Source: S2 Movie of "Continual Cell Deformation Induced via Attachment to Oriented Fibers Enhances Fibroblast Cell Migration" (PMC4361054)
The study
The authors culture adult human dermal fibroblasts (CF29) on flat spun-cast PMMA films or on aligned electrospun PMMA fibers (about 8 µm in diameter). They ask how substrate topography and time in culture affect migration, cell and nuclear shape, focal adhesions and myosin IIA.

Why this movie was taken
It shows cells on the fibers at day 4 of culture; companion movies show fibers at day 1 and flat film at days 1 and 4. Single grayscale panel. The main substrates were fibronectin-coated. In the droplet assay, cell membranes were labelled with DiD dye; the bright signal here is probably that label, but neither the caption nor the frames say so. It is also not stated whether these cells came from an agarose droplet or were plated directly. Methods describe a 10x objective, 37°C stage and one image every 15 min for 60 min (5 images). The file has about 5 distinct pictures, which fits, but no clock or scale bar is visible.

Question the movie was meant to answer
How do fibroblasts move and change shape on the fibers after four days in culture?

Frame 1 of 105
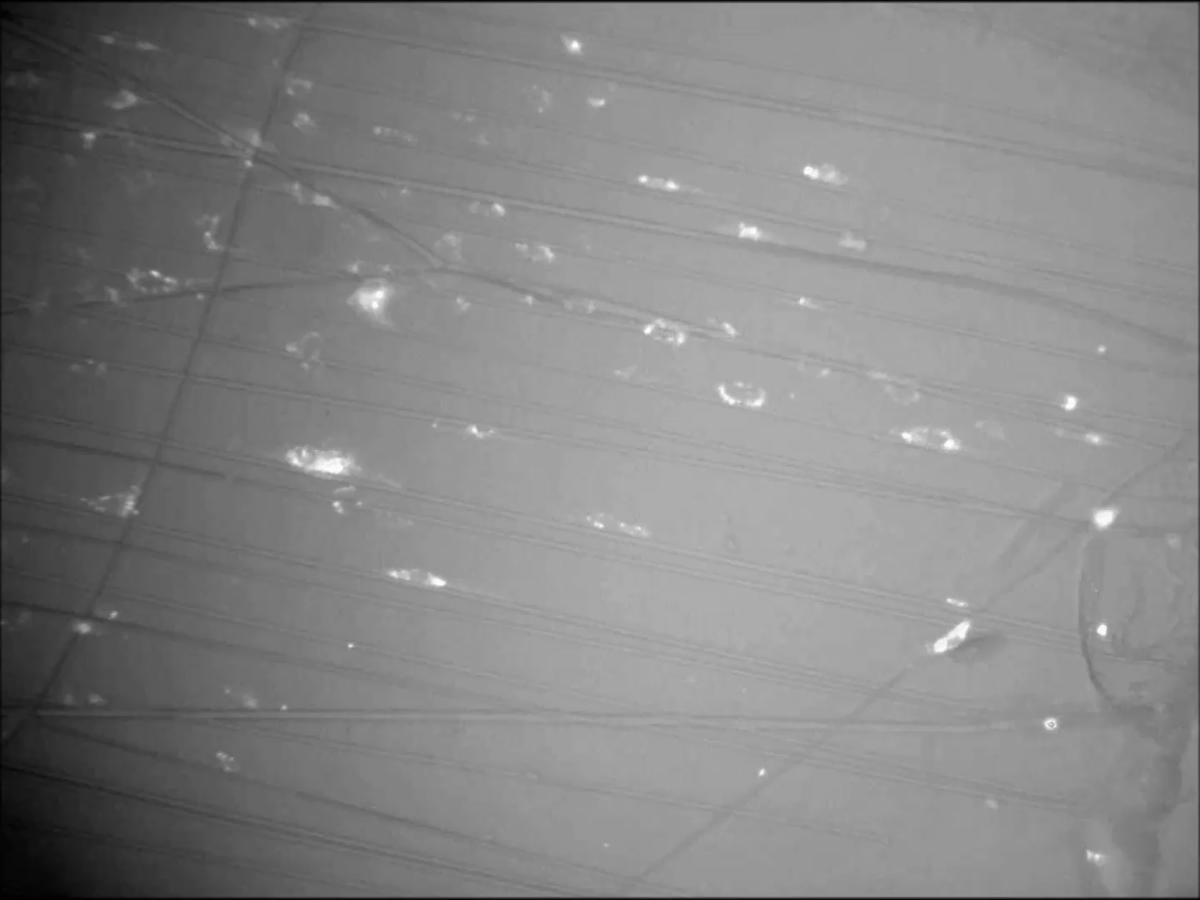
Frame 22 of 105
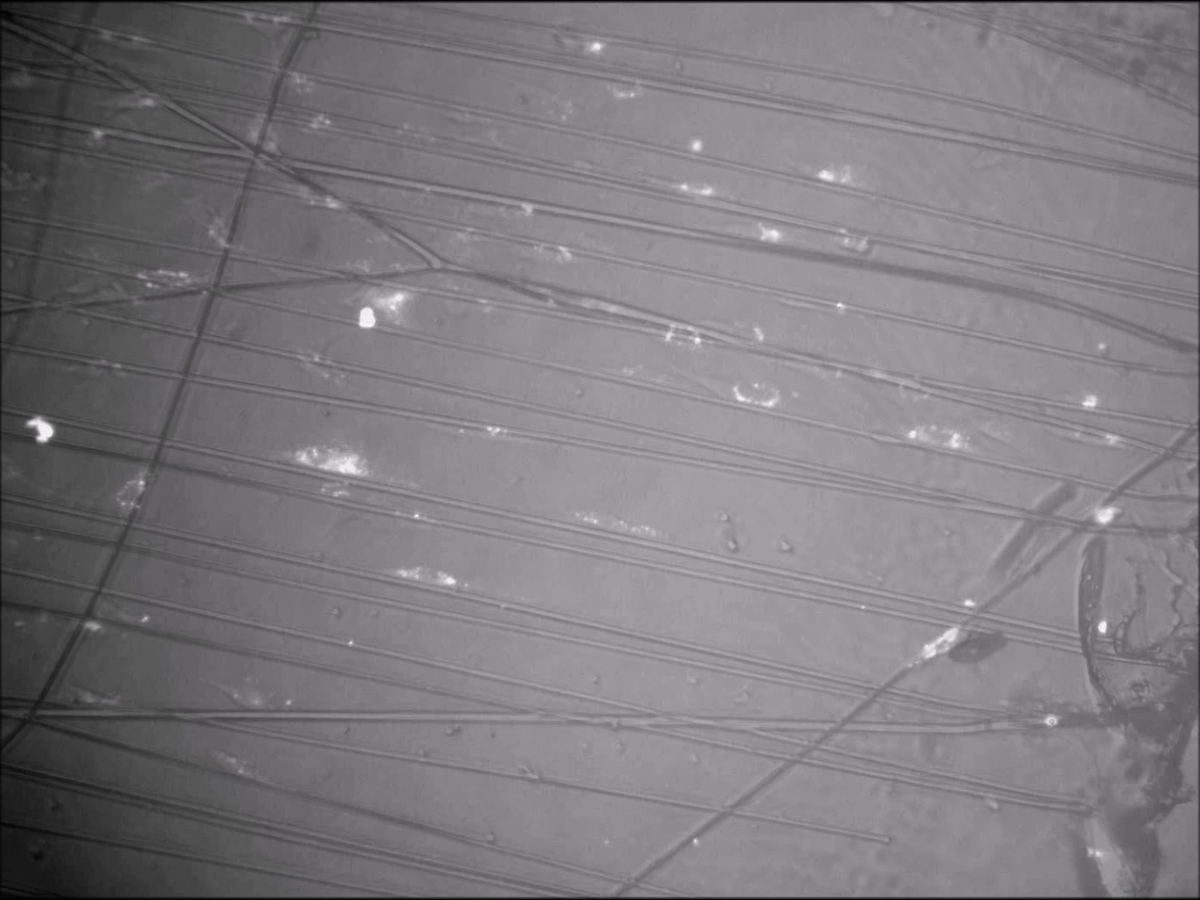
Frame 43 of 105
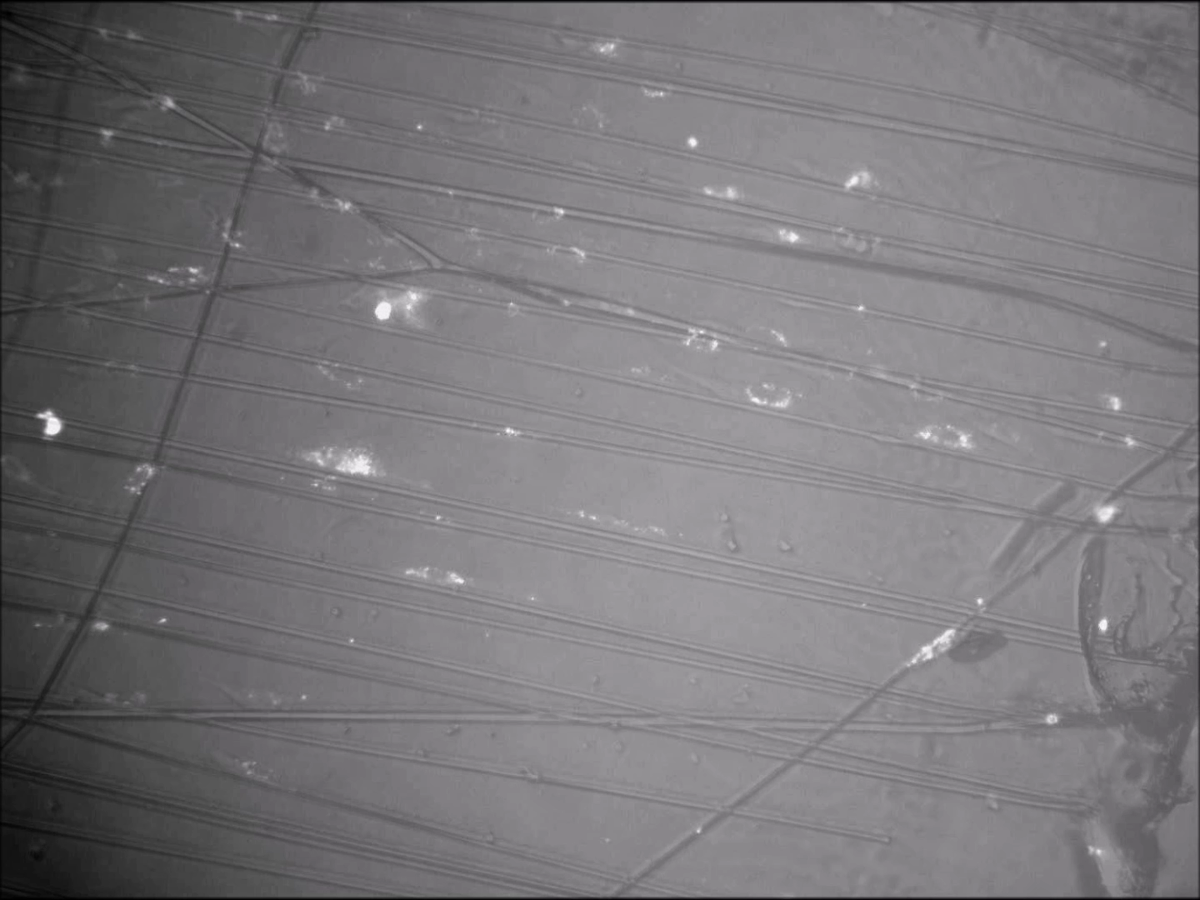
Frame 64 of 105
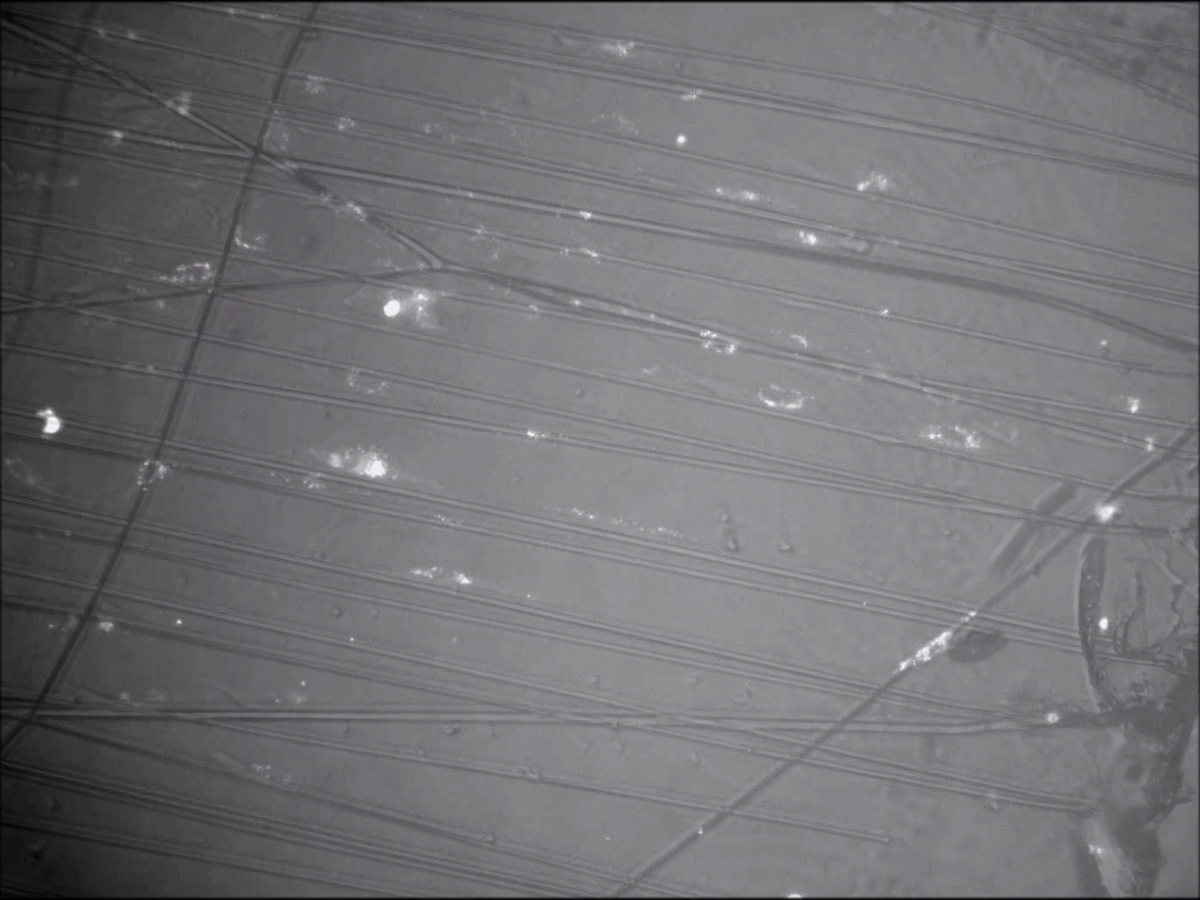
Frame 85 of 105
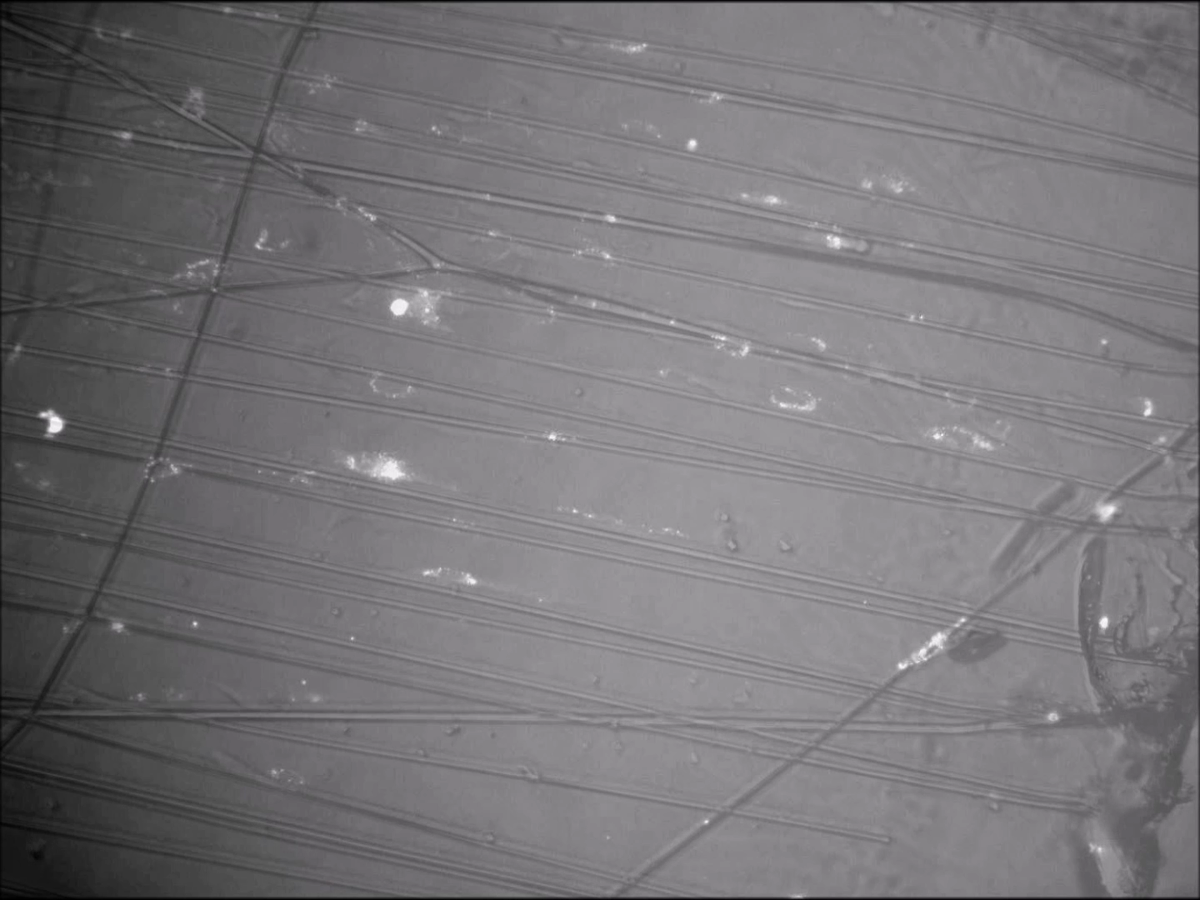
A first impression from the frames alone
Two labelled bodies slide past each other in opposite directions without visible recoil. The bright cell advances toward the sparser side in every picture. The small body on its flank starts nearly level with the cell's front, steps back each interval, becomes longer and thinner, and ends mostly behind it. The earlier notes placed backward movers only near the top of the crowded edge, so this is an opposite mover inside the main stream. Fibroblasts that collide often recoil or change direction through contact inhibition of locomotion (established). If the small body is a cell, neither partner reverses here, possibly because each is held to its own fiber or they move at different heights. The lengthening could instead mean the small body is membrane being drawn out by, or left behind, the bright cell.

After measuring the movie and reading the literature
A fibroblast slips back past an oncoming neighbour
In one pair on aligned plastic fibres, a small faintly labelled body, probably a fibroblast, moves steadily backward while a bright cell beside it moves forward, and neither turns round in the five pictures; whether they touch is not known.

What cannot be shown comes first. There is no nuclear stain, cell outline or depth, so the small body is not proven to be a cell and contact is not proven. A test for a connecting strand was inconclusive: one gap, measurable only in the last picture, gave a contrast like that of the bright cell's own thin process, possibly from the fibre.

What is seen is one pair in five pictures. A large bright fibroblast moves 58 px forward and a dim body at its flank moves 45 px back, opposite in 4 of 4 intervals and at three thresholds. Drift is far too small to explain this. The body starts level with the bright front and ends wholly behind the bright label. It narrows mostly in the first interval, from an out-of-focus picture, and its core does not lengthen; granules ahead of it give that impression. Its label also fades, which weakens all size measures.

The body is most probably a weakly labelled fibroblast. Two granule rows surround a dark centre and persist from picture to picture, and leading granules keep similar offsets in the three pictures where they appear. Shed membrane should stay still and drawn membrane should follow the bright cell. I put two separate cells at about 80%.

The bright label lies on one side of a fibre. The body lies mostly between that fibre and the next, with its upper granules over the fibre. Separate tracks are therefore a sufficient explanation, but the role of the fibre is inferred. Recoil shorter than the picture interval, or before filming, would be missed; another forward cell is close ahead in the first picture.

Such reversals are uncommon here: of 80 tracked patches 54 go forward and 7 back. Of the four flagged as consistently backward, this is the only clean case along the parallel fibres. One similar case occurs on fibres at day 1. One looser case occurs on film at day 1 beside a nearly stationary cell, which counts against fibres being necessary. None was confirmed on film at day 4.

The paper reports movement along fibres, side attachment and minimal contact, and its Figs 1, 2, 4 and 7 plot no encounters. Walk-past is already a named outcome on flat lines (PMC3773336) and in a model (PMC5161303). What remains is a single example of passing on neighbouring tracks. It does not test contact inhibition. Nuclear and membrane labels, depth and one-minute imaging of many encounters would.

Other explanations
(1) Membrane shed or drawn out by the bright cell (about 12%). For: dim, close, ends behind, and a thin strand is not excluded. Against: shed debris should stay put and a tether should pull forward, yet the body moves 45 px backward against stationary fibres; the ring pattern persists.
(2) Rearward-moving part of the bright cell (about 5%). For: retraction could move material backward. Against: it starts beside the front, lies mostly on another track, and has its own leading granules.
(3) Drift, focus or display artefact (about 3%). For: the first picture is out of focus. Against: drift is below 1 px and the opposite motion holds in the four sharp pictures.
(4) Compatible with the best explanation: the body may have recoiled before filming from the bright cell's thin front process or from another forward cell, about 50 px ahead in the first picture. Contact inhibition would then be working. Untested.

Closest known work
Nearest opened: PMC3773336 (passages), neural crest cells on 22-µm lines recoil, adhere or walk past. Same: walk-past as a named outcome. Differs: cell type, a flat line shared by both cells, and demonstrated contact.
PMC5161303 (passages): model of reversal, sticking, walk-past and chaining, quoting about 2% walk-past in those data. Differs: simulation on one stripe.
PMC4850354 (cell contact under confinement) is cited there but could not be opened. Work on suspended nanofibres is only recalled and was not found. PMC12300551 (skin fibroblasts on parallel electrospun fibres) was seen only as a search abstract.
Left as new: a single example in dermal fibroblasts on adjacent 8-µm fibres, without proven contact.

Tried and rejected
Drift: rejected. Lengthening of the core: not supported. Strand between the bodies: tested with the bright cell's thin process as comparison, inconclusive; my first report's 'no labelled strand' was by eye only. Automated opposed-pair search: 7 flagged pairs in S2, 3 involving this body (two are two patches of the same bright cell, one a jumped track) and the others involving jumped or merged tracks; I count one event. A check returned nothing and was rerun as a check. Passing-versus-recoil rates cannot be estimated from one event and five pictures.

